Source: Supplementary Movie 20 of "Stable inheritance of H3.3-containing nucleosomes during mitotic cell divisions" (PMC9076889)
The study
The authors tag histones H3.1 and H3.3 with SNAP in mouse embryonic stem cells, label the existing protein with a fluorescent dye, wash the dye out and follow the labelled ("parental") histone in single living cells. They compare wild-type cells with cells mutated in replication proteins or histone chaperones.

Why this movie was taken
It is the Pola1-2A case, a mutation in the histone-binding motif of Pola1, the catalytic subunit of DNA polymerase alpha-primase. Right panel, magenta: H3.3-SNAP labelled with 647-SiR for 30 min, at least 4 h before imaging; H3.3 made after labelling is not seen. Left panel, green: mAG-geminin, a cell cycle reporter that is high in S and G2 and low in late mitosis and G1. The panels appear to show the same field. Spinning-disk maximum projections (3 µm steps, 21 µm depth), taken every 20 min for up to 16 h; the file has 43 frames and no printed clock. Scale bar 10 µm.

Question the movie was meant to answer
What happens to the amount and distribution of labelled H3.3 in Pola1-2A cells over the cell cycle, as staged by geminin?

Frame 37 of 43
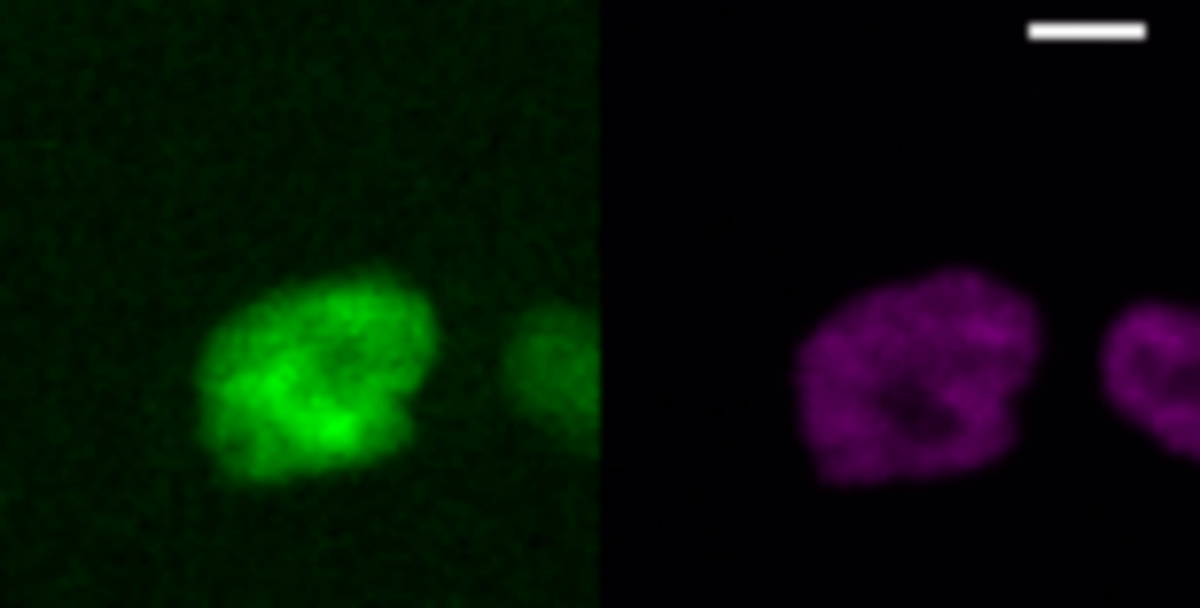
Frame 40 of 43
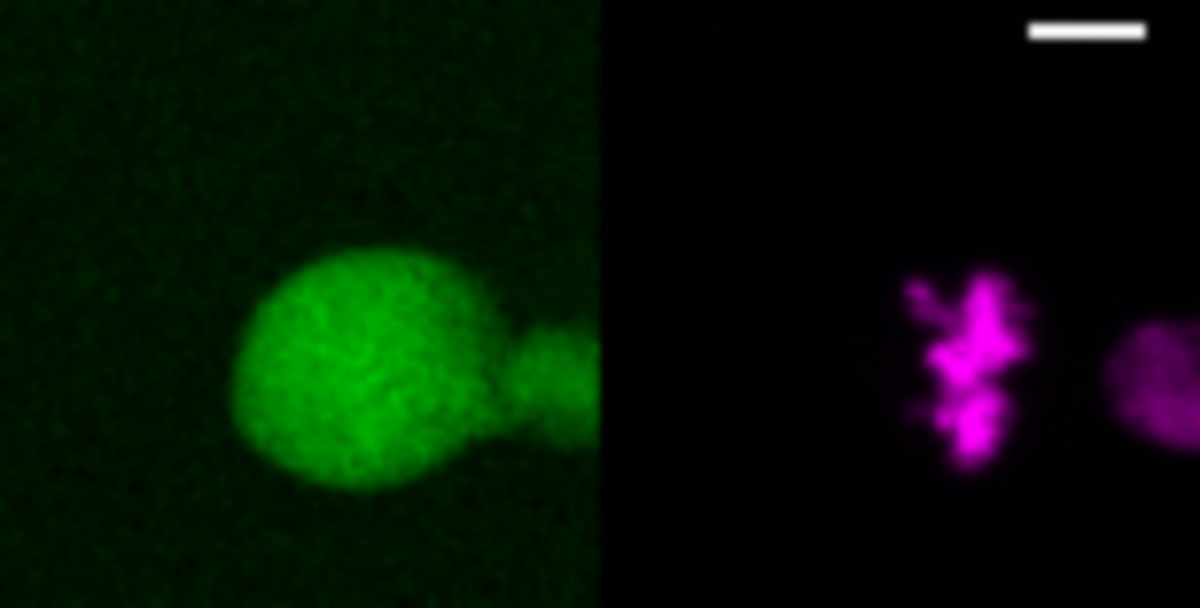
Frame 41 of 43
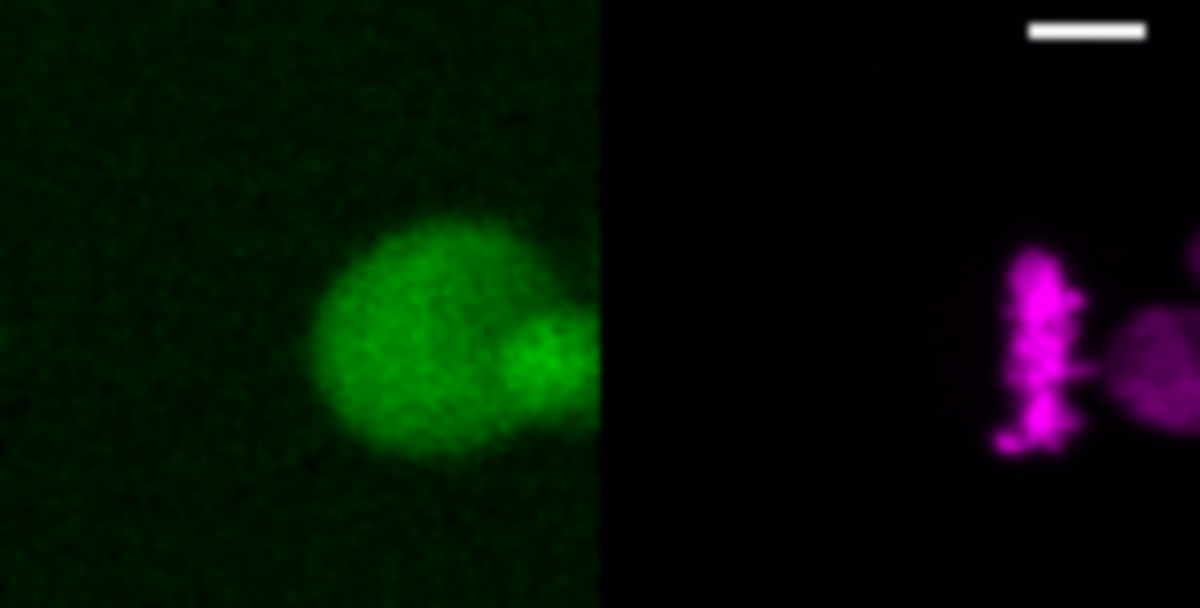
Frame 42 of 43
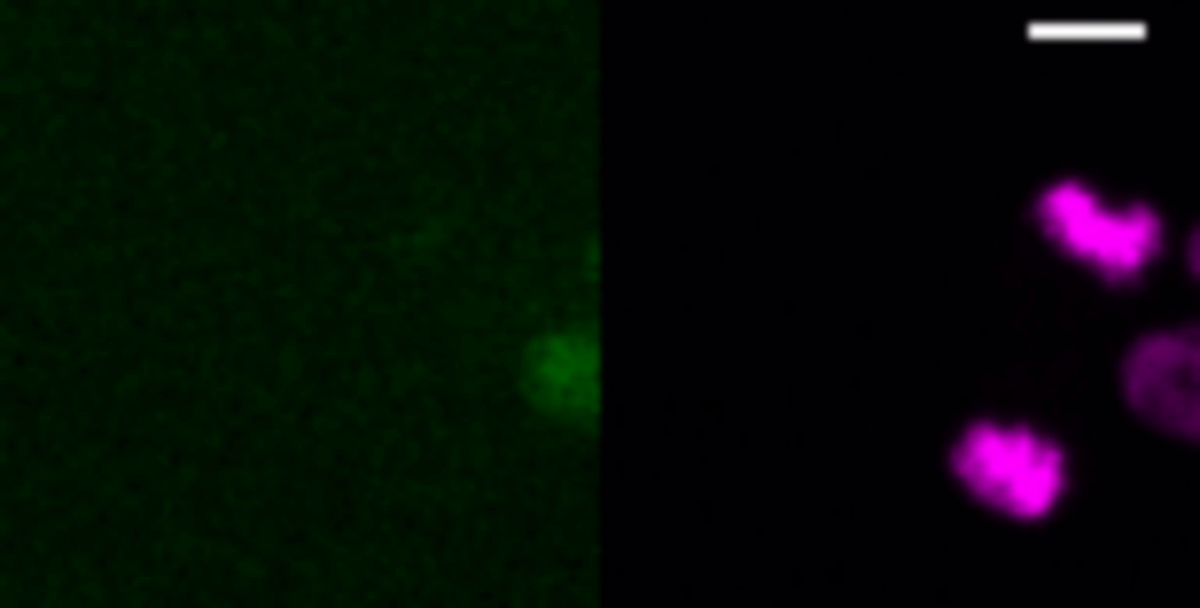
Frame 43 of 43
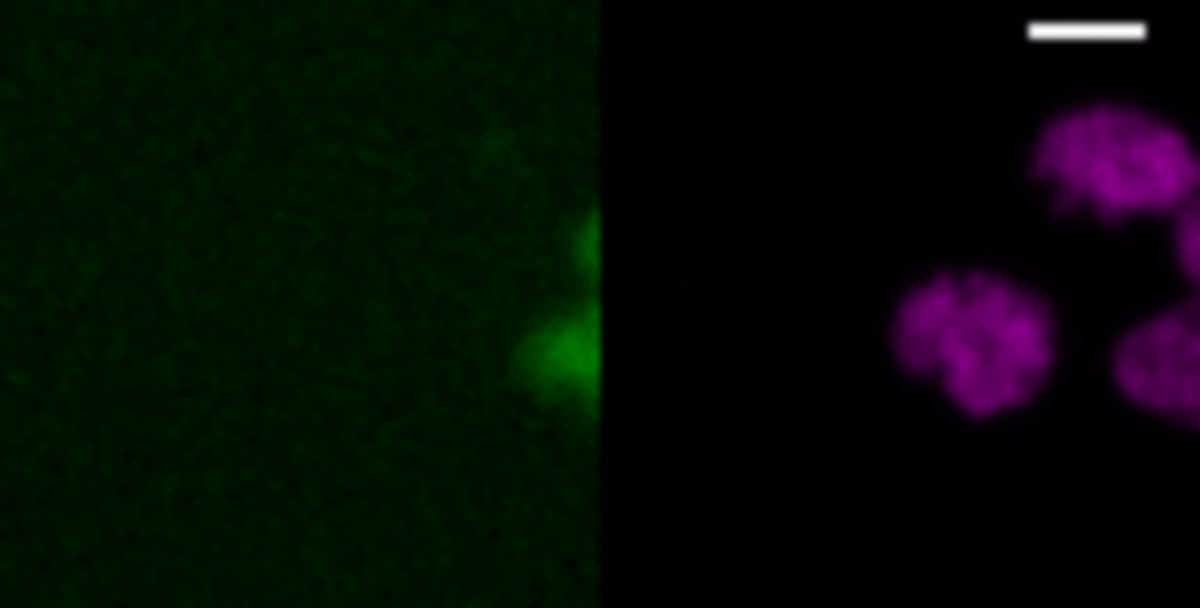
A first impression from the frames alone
The division axis turns by most of a right angle between metaphase and late anaphase/telophase. Seen: in frame 41 the H3.3-labelled plate is straight and roughly parallel to the neighbour's border. A plate like this should send its sisters toward and away from that neighbour. In frame 42 the masses lie along a line only about 20° from the old plate's length, and each is elongated across that line. Established: sisters normally separate perpendicular to the plate, and spindle rotation is usually limited once anaphase starts. Inference: the spindle or the whole rounded cell turned by roughly 70° within 20 min, so the daughters separated alongside the neighbour instead of into it. Crowding or adhesion may set the final axis late. The 20 min gap hides whether rotation came before, during or after anaphase onset.

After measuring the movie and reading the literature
Chromosome plate turns before the cell divides
In one stem cell the line of division swung by about 70 degrees between two pictures 20 minutes apart; a second cell in the same study does the same with no neighbour in view, and mouse stem cells are already known to rotate their chromosome plates until they split.

What cannot be tested comes first: the movie has no spindle or membrane marker, no depth information and no frame at anaphase onset, so the cause and timing of the turn stay open.

What is seen is clear. Chromosome sets normally part at right angles to the metaphase plate. In this Pola1-2A stem cell the plate stood upright in frame 41 (90-92°). Twenty minutes later the sisters lay about 22 µm apart on a line at 110°, almost along the old plate, a turn of about 72° in projection. Each mass is elongated roughly across the new line. The midpoint moved only about 1.3 µm, the neighbour stayed put, no frame repeats, and the plate was edge-on. The observation is real in this one cell.

Across this movie and five others, three divisions offered a clean edge-on plate one frame before separation, and two of three turned by more than 70°. The second is Movie 18 (Mcm2-2A): plate at 80-84°, sisters at 94-95°, with nothing else visible in its crop even at high gain. Its sisters are nearly round, so their shape does not confirm the axis. Movie 17 (Pole4 KO) divided within about 20° of perpendicular, as the textbook predicts. Movies 7 and 19 lacked clean plates. Wild-type Movie 16 hints at an out-of-plane turn, but its frame-40 plate predicts the final axis within about 6°, so I do not count it. A turn therefore does not seem to need a neighbour in view, but that rests on one cell, and contacts outside the crop or unlabelled cells remain possible. No clean in-plane turn was found in wild type among the movies opened.

The source paper does not discuss division axis in the passages I searched. Fig. 4 appears to use this cell but skips the frame showing the turn; Supplementary Fig. 6 and Fig. 3 deal with histone amounts. Fig. 7c holds a Pole4 KO triplet with a similar turn, by eye and beside a neighbour; other rows look perpendicular.

The behaviour is known. PMC8349555 found extensive plate rotation in mouse ES cells, persisting up to anaphase at colony edges. Fly wing spindles and mouse epidermal divisions also change axis late.

Best reading: ordinary, known rotation sampled too coarsely (about 85%), probably mostly before anaphase (about 70%). Against early timing, the plate looked steady in frames 40-41 and the daughters' axis moved another ~19° afterwards. Redirection by the neighbour is untested. Lesson: at 20 minute sampling, the previous plate can mislead about the division axis.

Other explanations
1) Much of the rotation during or after anaphase (compare PMC6959978): about 25%. For: geminin gone and sisters about 22 µm apart in frame 42; axis moves a further ~19° by frame 43; steady plate in frames 40-41. Against: masses roughly square to the new axis, although a turn of the whole figure would keep this too. This divides the timing only; it can be the same known behaviour.
2) Neighbour contact redirects the division: about 10% as a contributing cause. For: the old axis pointed at the neighbour and the new one runs beside it. Against: Movie 18 turned as much with nothing in its crop, though contacts outside the crop or unlabelled are possible. One cell, no membrane marker: untested.
3) Pola1-2A effect: under 5%. One Mcm2-2A cell turns equally; no clean in-plane wild-type turn was found, so the mutant background as such is not excluded.
4) Projection, drift or frame splice: under 2%. Edge-on plate, stable midpoint and neighbour, no frame jump.

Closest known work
Nearest: PMC8349555 (opened). Fast 3D tracking of H2B-labelled metaphase plates in mouse ES cells, typically on gelatin: extensive plate rotation, decreasing before anaphase inside colonies but not at the periphery; enhanced spindle movements attributed to unequal E-cadherin. Same: cell type, plate as spindle proxy, large late rotation, contact idea. Different: many cells and fast sampling there; one 20 min step in a replication mutant here. I read passages, not per-cell angles, so whether 70° within 20 min is typical was not checked. Left as new: nothing established.
PMC6959978 (opened): mouse epidermis, 30-40% of divisions are oblique at anaphase and reorient in telophase, needing adherens-junction proteins. Same: late axis change linked to contacts; different tissue and timing.
PMC4958339 (opened): fly wing disc; spindle angles vary widely in prometaphase and metaphase and do not reliably predict division orientation until anaphase. Different organism.
PMC5839792: search listing only.

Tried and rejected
Tested and rejected as causes of the observation: threshold dependence (60-150, weighted PCA), drift, duplicated or spliced frames, tilted-plate projection. Weakened only: neighbour dependence and Pola1-2A specificity. The measurement also finds near-perpendicular division (Movie 17). Corrected from my first version: Movie 16 no longer counts as a repeat (its turn is inferred, not measured, and another cell touches its crop edge in frames 26-29 and 37, though none is visible in 39-42). Not possible: anaphase timing, 3D angles, rates across cells, contacts outside the crops or by unlabelled cells.

